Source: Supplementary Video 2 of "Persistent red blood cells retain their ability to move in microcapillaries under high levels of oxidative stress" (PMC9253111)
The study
The authors use a PDMS microfluidic device to imitate microcirculation, expose human red blood cells from healthy donors to the oxidant tert-butyl hydroperoxide (tBuOOH, 0.1-1.5 mM, 4-5 h at 37 °C), and measure how single cells travel through narrow channels.

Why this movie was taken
It is the representative recording of cells treated with 1.5 mM tBuOOH, the highest dose; a companion movie shows untreated cells. Brightfield, no stain, one panel showing one of the device's 16 microchannels. The narrow microchannel is about 2.5 µm wide, 8 µm high and 200 µm long, with wide channels before and after it; the device also has alignment chambers to guide cell entry. Cells are driven by constant hydrostatic pressure, diluted so that one cell at a time should be in a microchannel. The camera ran at 400 frames/s or more with a 20x objective; no clock or scale bar is printed, and about half of the file's frames are repeats.

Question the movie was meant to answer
How do individual treated red blood cells move through the narrow microchannel?

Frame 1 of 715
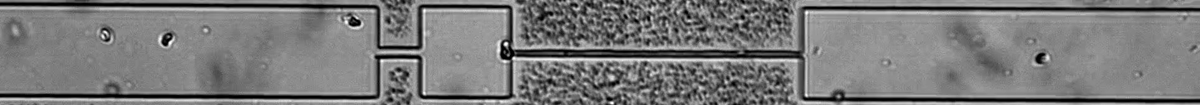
Human red blood cells are being pushed through an artificial capillary. A healthy red cell is a flexible disc about 8 µm across and 2 µm thick. It fits through small vessels because it has spare membrane area, fluid haemoglobin inside and an elastic spectrin network under the membrane. Here, constant pressure should drive each cell through a short neck and alignment chamber into a slit 2.5 µm wide and 8 µm high, where it must turn on edge or fold and slide along the walls. The cell has no motor, so its passage reflects driving pressure against its stiffness, shape and wall friction.

In other work, tBuOOH oxidises haemoglobin, peroxidises lipids and damages or cross-links membrane skeletal proteins, all of which can stiffen the cell. The movie tests how such cells enter and cross the slit.

At this moment a dark, compact cell, or possibly two together, sits at the slit's mouth; one frame cannot tell whether it is stuck or just arriving. A faint body near the slit's far end may be another cell. Several small, dark cells lie upstream, and one lies beyond the exit. The small, pale ring just past the exit could be a cell that has lost haemoglobin, a fragment or debris.

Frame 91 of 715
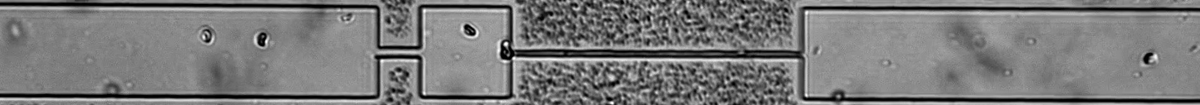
The cell at the slit's mouth is held there, not just arriving: it keeps its place and shape while its neighbours travel on. Its membrane may be too stiff to fold into the slit, or it may have stuck to the wall; the frames cannot separate these. It does not seal the slit, because the cells upstream and the one beyond the exit advance at similar speeds, so plasma-free fluid must still be leaking past it.

Meanwhile another cell crosses the short neck quickly, where the same flow squeezes through a smaller gap, then slows in the alignment chamber. It drifts off the midline and tilts, carried by the spreading flow. It stays compact and oblong, though passing this neck tests deformability less than the long slit will.

Correcting the first note, the faint body in the slit and the small pale ring past the exit do not move, so they are attached material or device features rather than cells in transit.

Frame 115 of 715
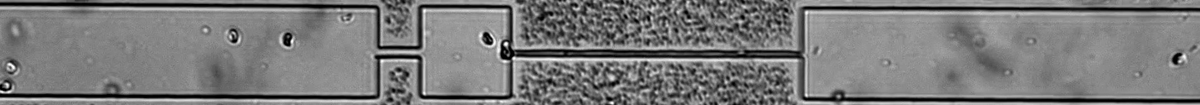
The cell in the alignment chamber is being drawn toward the slit, and the held cell now stands in its way. Its path bends back toward the midline until it lies almost against the held cell, which fits fluid still converging on the mouth and leaking past the obstruction. A stiff, compact cell probably cannot mould itself into the corners of a slit 8 µm high, leaving gaps. The held cell shows no stretching into the slit, so there is no sign of slow creep entry over this brief interval.

The cell beyond the exit keeps the same outline and orientation as it travels. That is compatible with a rigid cell, but the gentle flow here hardly tests deformability.

Two more cells arrive upstream near a side wall, so a queue may form. The small spot that appears to separate from the paler upstream cell stays fixed while the cell passes, so it is not a shed vesicle.

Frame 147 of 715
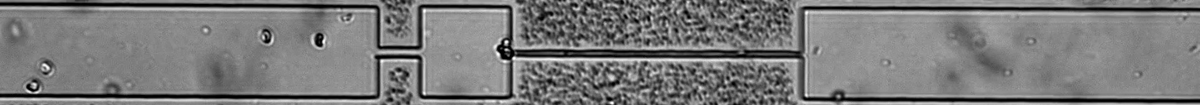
The arriving cell has now joined the blockage. It follows the converging flow onto the held cells, touches their upstream side and is caught there, and no cell passes into the slit. The mouth now holds a lobed cluster of two or, more likely, three cells, since the original body already looked double. The newcomer packs against the others without being visibly drawn out, as stiffened cells would, though contact alone does not show that the membranes have adhered; flow could simply be pressing them together.

Fluid still leaks past, but less freely: as soon as contact is made, the upstream cells slow together by about a tenth. The extra cell therefore adds a modest, measurable resistance on top of that already set by the long, narrow slit and the first obstruction.

Of the two newest arrivals, the one beside the wall lags its neighbour, as expected where wall friction slows the fluid. Both stay compact. The downstream cell has left view, and no cell has crossed the slit to replace it.

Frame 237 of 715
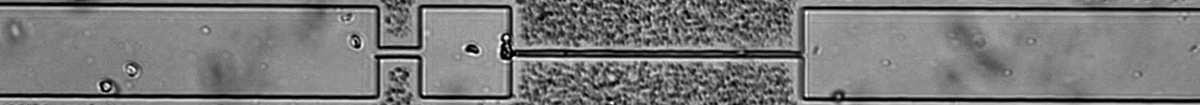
The blockage rearranges and begins to yield: the cell that had just joined it first protrudes upstream, then slides in beside the others, pushing one end of the cluster outward along the chamber wall. Flow can therefore still roll or push these cells, so contact has not locked them in place. As they settle, a short tip creeps into the slit's mouth, a few micrometres at most. Slow creep under steady pressure is what a stiff or swollen cell would show, although it is unclear which cell supplies the tip.

Fluid continues to leak past, but the upstream cell farther from the wall loses roughly another tenth or more of its pace as the tip advances, as expected if a cell in the opening costs flow; the one nearer the wall still lags. The leak delivers another cell, which shoots through the neck in a narrow, lengthwise profile and then slows in the chamber. It regains a compact, two-lobed outline, then turns to a more crescent-like view while drifting back toward the midline and the cluster. Turning on edge, slight squeezing or both could explain its narrowing. The short neck thus passes a cell readily, whereas nothing has yet come through the slit.

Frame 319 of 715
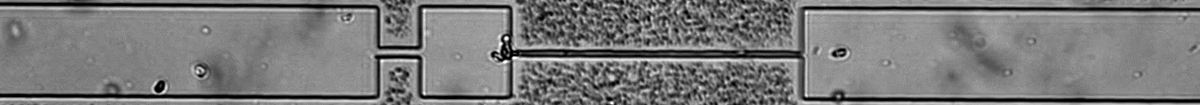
The blockage proves to be passable: a red cell comes out of the slit's far end while a cluster still sits at its mouth. The traveller is the crescent-shaped cell. It meets the side of the cluster, slides along the chamber wall to the opening and drains into the slit within about 15 ms, leaving the cluster as it was. While it plugs the opening, the upstream cells fall to about half their pace and then recover, so a cell needs time and pressure to enter.

Once inside, it crosses the 200 µm in about 25 ms, faster than the next cell drifts across the chamber. It moves as a drawn-out body roughly 14 µm long, though motion may add to that length, then emerges narrow and lengthwise and broadens into an intact oblong. Some treated cells therefore remain able to deform and pass, so damage is probably uneven.

That next cell has just touched the cluster and protrudes upstream of it. The short tip already creeping into the slit stays there and lengthens slightly. Meanwhile the upstream cell nearest the wall turns from a ring to a dense, edge-on-like profile, as wall shear would make a tumbling cell do; its neighbour keeps its orientation.

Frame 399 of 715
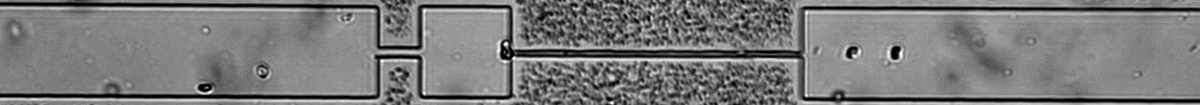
The slit takes in two more cells, by two different routes. The cell that had just touched the cluster slides along the wall to the opening and enters within about 15 ms, cutting the flow to roughly a third while it plugs the mouth. It crosses in about 30 ms and is the second cell to leave. It did not displace the cells beside it.

The tip already wedged in the mouth behaves differently: it lengthens slowly, from about 6 to 10 µm, as flow sags further, then suddenly lets go and shoots into the slit, nearly reaching the far end. The cluster returns at once to the outline it had before any cell joined it. The released cell is therefore most likely the first one to join, delayed at the mouth for about a third of a second, and the original residents stay behind. Slow creep followed by abrupt release is how a stiff or swollen cell would enter once enough of it is inside.

Cells on both sides then speed up together by about half, showing how much flow the wedged cell had cost.

The second cell emerges narrow and lengthwise, then rounds up. The first turns crosswise, while the upstream cell swings parallel to the wall. This resembles tumbling, which healthy cells also show in thin fluid.

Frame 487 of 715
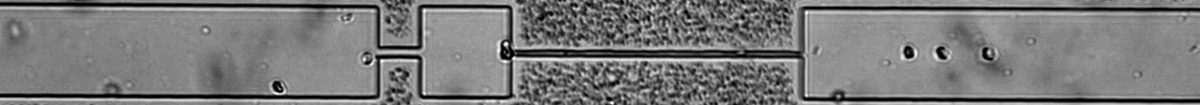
The slit delivers a third red cell, the one that had been wedged in its mouth and was released; it emerges behind the two already beyond the exit, although none was delivered to the chamber meanwhile. Its crossing took only about 20 ms, so its long delay lay entirely at the entrance. The remaining cluster then holds its shape, and cells on both sides keep a nearly steady pace, so resistance does not appear to change again.

The newcomer comes out tapered and lengthwise, then becomes a compact oval with a pale centre. Even this slow entrant therefore shows no obvious lasting damage. The leading cell changes from a crosswise bar to a ring, most simply a disc turning to show its dimple. The middle cell becomes a crescent beside a pale, faintly bounded region and stays that way. A tilted or cup-shaped cell would explain this; oxidative displacement of haemoglobin to one side, known from other work, is a more speculative alternative.

Upstream, the paler cell reaches the neck on converging flow, while its wall-side neighbour lags and tilts.

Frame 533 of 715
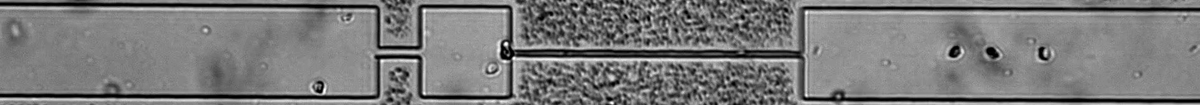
The remaining cluster still leaks without shedding any cell: it keeps its shape, nothing new leaves the slit, and cells on both sides keep a nearly steady pace, so resistance appears constant. The paler cell meanwhile shoots through the neck, slows in the chamber and drifts off the midline, nearing the cluster without touching it. It remains pale and rounded after the squeeze, so the neck leaves no visible lasting deformation. Its paleness could reflect lost haemoglobin, a flatter view or a different focal height.

Beyond the exit, the trailing cell turns from a ring to a solid oval, then to a tilted crescent whose pale centre begins to close again. One cell passing through these views favours tilting of a dimpled or cupped disc, and weakens my haemoglobin-displacement idea for its crescent-shaped neighbour. The three cells slowly spread apart, probably because they ride in slightly different streamlines, and show no sign of adhering to each other.

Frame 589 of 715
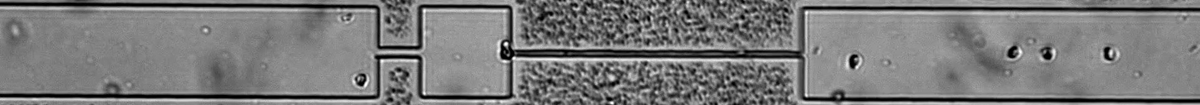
The slit passes a fourth red cell, although the cluster still sits at its mouth. The pale cell reaches the cluster's side, slides along the chamber wall to the opening and drains into the slit within about 10 ms. The cluster neither shifts nor loses a cell, so the newcomer slipped past it. While it plugs the mouth, cells on both sides drop to about half their pace, then regain it at once, so the squeeze at the entrance briefly throttles the whole channel. It crosses in about 20 ms as a drawn-out body. Its dark look after exit means its earlier paleness came mainly from tilt or focus, not haemoglobin loss.

The emerging cell slows as the flow spreads, drifts off the midline and keeps an intact oblong outline, so the squeeze leaves no obvious damage.

Ahead of it, the middle cell changes from a solid oval to a notched cup, again favouring tilting. The leader pulls away while the trailing cell gains slightly on the middle one, so the three are no longer all spreading apart. Upstream, the wall-side cell curves inward toward the neck.

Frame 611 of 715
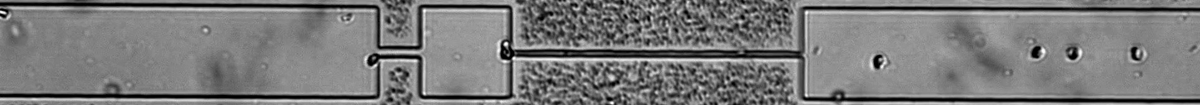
The cluster neither grows nor sheds a cell during this interval, and leaking flow continues to carry the others. The wall-side cell reaches the neck last because it rode in slow fluid near the wall. It now moves mainly sideways across the channel's end, speeds up as the streamlines converge, and reaches the neck's lip as a darker, elongated profile pointing into the opening. Turning on edge explains this most simply, though slight stretching is possible; the cell has not yet been squeezed.

Beyond the exit, the fourth cell has settled to about the same pace as those ahead, so its early slowing ended once the flow had spread. The middle and trailing cells barely rotate and keep their notched and crescent outlines, as expected near the midline, where shear is weak. Their gap no longer closes, so the trailing cell's earlier gain has not continued.

Another elongated, tilted cell arrives far upstream beside the opposite wall.

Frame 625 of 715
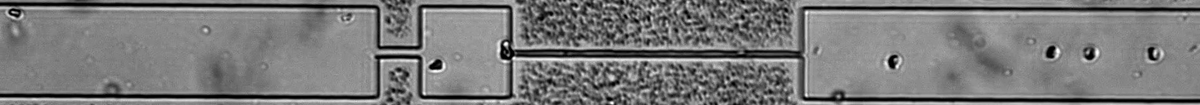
The wall-side red cell clears the short neck, its first squeeze in view, in a small fraction of the time it took to approach. Incompressible flow must speed up sharply through so small an opening; inside, the cell is barely more than a faint streak, probably motion blur, so its folding or turning cannot be judged. It comes out compact and dark with one tapered side, then slows abruptly as the chamber widens. It drifts off the midline toward the side it came from, so it probably kept to one side of the neck. The taper could be a tilted view or incomplete shape recovery, as it does not clearly round up here.

The cluster keeps its outline and the four cells beyond the exit keep nearly equal pace and spacing, so neither the leak nor the resistance visibly changes. Far upstream, the new ring-like cell moves more slowly beside the wall while its long axis swings, consistent with wall shear turning it.

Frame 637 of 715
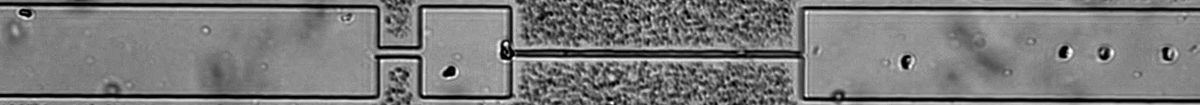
The newest cell is drifting slowly across the alignment chamber, and the leaking cluster ahead of it neither changes nor sheds a cell. The drifting cell advances in small, shrinking steps and still moves away from the midline, so it is carried by the spreading flow and has not yet met the streamlines that converge on the slit. It turns slightly but stays compact and tapered. This cannot be read as stiffness: allowing for repeated frames, the interval probably spans only about 15 ms, while healthy red cells, in other work, take roughly a tenth of a second to recover from stretching. A tilted disc would also look tapered.

The four cells beyond the exit keep nearly equal pace and hold their notched and crescent outlines, so weak midline shear is barely turning them and resistance looks steady. The upstream cell near the wall lags slightly while its long axis keeps tilting, as a disc does in wall shear.

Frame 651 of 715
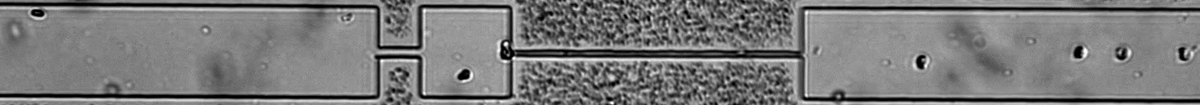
The cell in the alignment chamber has stopped wandering sideways and is being carried along towards the slit. Its steps no longer shrink, and it now keeps nearly the same pace as the cells beyond the exit, as expected when one continuous flow fills compartments of similar width. The jet from the neck has therefore spread out, but the slit's converging flow has not yet bent the cell's path inward. It stays compact and tapered. The cluster ahead neither grows nor sheds a cell, so the leak looks steady.

Beyond the exit, the middle cell gains slightly on the leader while the trailing one falls back a little, refining my description of equal pace. All three ride close to the midline, so the difference probably comes from unseen height in the channel, where flow is fastest at mid-depth. The middle cell's off-centre pale dimple barely changes, so it travels without appreciable tumbling. The upstream cell still lags beside the wall.

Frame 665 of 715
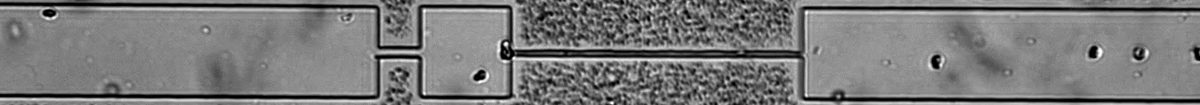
The cell in the alignment chamber is still being carried straight toward the chamber's end at a steady pace, without yet being drawn inward to the slit. In slow, viscous flow, the pull of a narrow outlet is felt mainly within about half a channel width, so this cell should soon bend toward the midline. It stays compact and barely turns. The cluster neither sheds nor gains a cell, and cells on both sides keep their pace, so the leak looks constant.

Beyond the exit, the middle cell still gains slightly on the leader, which is leaving view, while the trailing cell falls a little behind. The middle cell keeps its off-centre pale dimple and the trailing one its crescent, so neither visibly tumbles. The trailing cell's inner edge looks faintly scalloped; oxidative membrane crenation is possible, but its bright optical halo makes this uncertain. Upstream, the wall-side cell still lags, with its long axis near the flow direction.

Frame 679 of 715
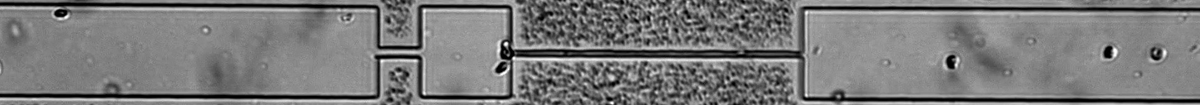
The cell in the alignment chamber has been captured by the flow converging on the slit, as the last note expected. Its path bends toward the midline only near the chamber's end, and there it speeds up relative to the cells beyond the exit, so the leak past the cluster is still drawing fluid in. Its long axis swings steeper, toward the mouth, and its profile becomes narrower. Converging flow aligns an elongated or tilted body in this way; slight stretching is possible, but turning on edge suffices. It ends beside the cluster, nearly touching, so whether it lodges or slips past is undecided. The cluster itself neither rearranges nor sheds a cell.

Beyond the exit, the leader leaves view, and the small body exposed behind it stays fixed, so it is not a shed membrane fragment. The others keep a similar pace and outline, the middle one still slightly faster. Upstream, the wall-side cell still lags, and the edge of another cell may be entering near the midline.

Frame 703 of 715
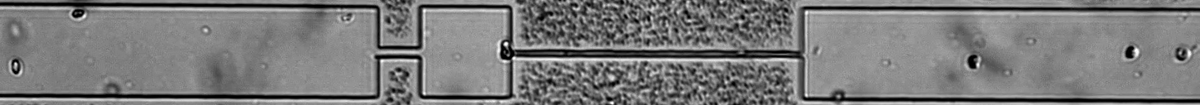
The slit's mouth passes the arriving red cell rather than trapping it. The cell swings against the cluster's side, slides along the chamber wall to the opening and feeds itself into the slit as a lengthening tip while its body outside shrinks away, all within about 10 ms. The cluster regains its former outline without losing a cell, so this is a newcomer slipping past rather than an exchange. It is then carried along the slit as a faint, drawn-out band and has nearly reached the far end, so the entrance is hindered but the slit itself is crossed quickly.

Cells on both sides fall to about half their pace while the newcomer fills the opening, then double it together once it is inside. The entering cell keeps changing shape while the others stall, so this is a real, brief occlusion of the leak. Stiffness, swelling and the narrowed opening beside the cluster could each make entry the costly step.

Beyond the exit, the trailing crescent keeps its faintly scalloped inner edge throughout, so the feature is not passing noise, but membrane crenation still cannot be told from halo optics. Upstream, the suspected entrant is a cell, an upright oval ring somewhat off the midline that outpaces its wall-side neighbour, as expected in faster fluid.

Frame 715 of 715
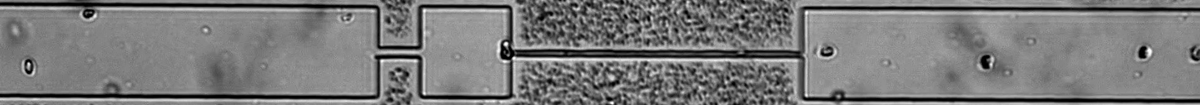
The slit has delivered a fifth red cell, the newcomer that had just slipped past the cluster, about 20 ms after it was fully inside. The cell leaves so fast that it first appears as a streak, probably motion blur, then slows as the flow spreads and nearly matches the cells ahead. It rounds from a compact body into a ring with a pale, off-centre dimple, so its crossing leaves no obvious lasting damage; turning could explain much of the change.

The cluster keeps its outline and cells on both sides hold their pace as the cell exits, so its departure does not visibly alter resistance. The middle cell passes over a fixed speck, not a shed fragment, and the trailing crescent stays scalloped.

Over the movie, then, the limiting step is entry: two or so cells stay lodged at the mouth throughout, one newcomer creeps in over about a third of a second, and four others slip past after only a brief throttling of the flow. Stiffening or swelling probably contributes, but this recording alone cannot separate them from adhesion or crowding.

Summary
Constant pressure drives oxidant-treated red cells through a short neck and alignment chamber into a slit narrower than a resting cell. Allowing for repeated frames, the movie spans at most about 0.9 s (about 1.25 ms per file frame). A compact body of two or so cells sits at the slit's mouth throughout without sealing it; fluid keeps leaking past and brings more cells.

Five cells reach the mouth and five cross. The first joins the cluster by frame 147 (about 0.18 s), packs in beside it, and from about frame 165 a tip creeps into the slit. The tip lengthens until a cell is released at frame 385 (0.48 s) and the cluster returns to its first outline. Four others (frames 259–273, 319–333, 535–545 and 679–689) slide along the wall past the cluster and enter within about 10–18 ms of contact. Cells leave the slit at about frames 293, 357, 401, 559 and 705 (0.37, 0.45, 0.50, 0.70 and 0.88 s). The slowly released cell is most likely the first newcomer, though an exchange with a resident cannot be wholly excluded.

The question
Treated cells move unevenly, and the unevenness lies at entry. Two or so residents never enter, one cell takes about a third of a second, and four enter promptly but cut the flow to a third or a half while they plug the mouth (frames 265–271, 323–331, 537–543 and 681–687). Once inside, all five move smoothly as drawn-out bodies and cross in about 18–30 ms, or 7–10 mm/s. The two slowest crossings came while the wedged tip was holding back the flow. All look intact afterward.

In the companion movie of untreated cells, ten cells enter the slit without pausing, the flow does not dip, no cluster forms, and crossing takes 9–10 frames. Relative to the flow in the wide channels, untreated cells cross at a similar or only slightly faster speed. The movie therefore shows retention and hindered entry better than slow sliding. It is one channel per condition, and the resident cluster narrows the opening, so these are not clean single-cell transits and stiffness cannot be separated from swelling, adhesion or crowding. In related work with the same oxidant, only part of the population becomes slow, with cell swelling and rounding and more occlusions (PMC8700079), which fits this mixture.

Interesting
1. Residents hold on while later arrivals pass. They are pushed aside by about 3 µm when a newcomer wedges in, then return to the same outline when it leaves (frames 125–385). That is what cells pinned by flow or tethered at one point would do. Persistence and recoil are certain, the cause is not. Reversing the flow would test adhesion; single-cell stiffness and volume in the same sample would test whether a damaged minority causes the obstruction.

2. A cell in the opening throttles the whole channel. Cells on both sides slow together at each prompt entry, and speed up by about half when the wedged cell is released (frame 385). Confidence is high that this is real, because the entering cell keeps changing shape while the others stall. In a capillary network such a pause would divert blood elsewhere. Measuring the stall in an unobstructed channel would show how much is due to the cell and how much to the cluster.

3. Downstream cells keep notched or crescent outlines, one with a faintly scalloped inner edge (frames 665–715). Tilted, cup-shaped cells are likeliest; membrane crenation or haemoglobin displaced to one side is speculative. Confidence is low, as optical halos interfere. High-magnification imaging with membrane dye and haemoglobin absorption, in treated and untreated cells, would test this.

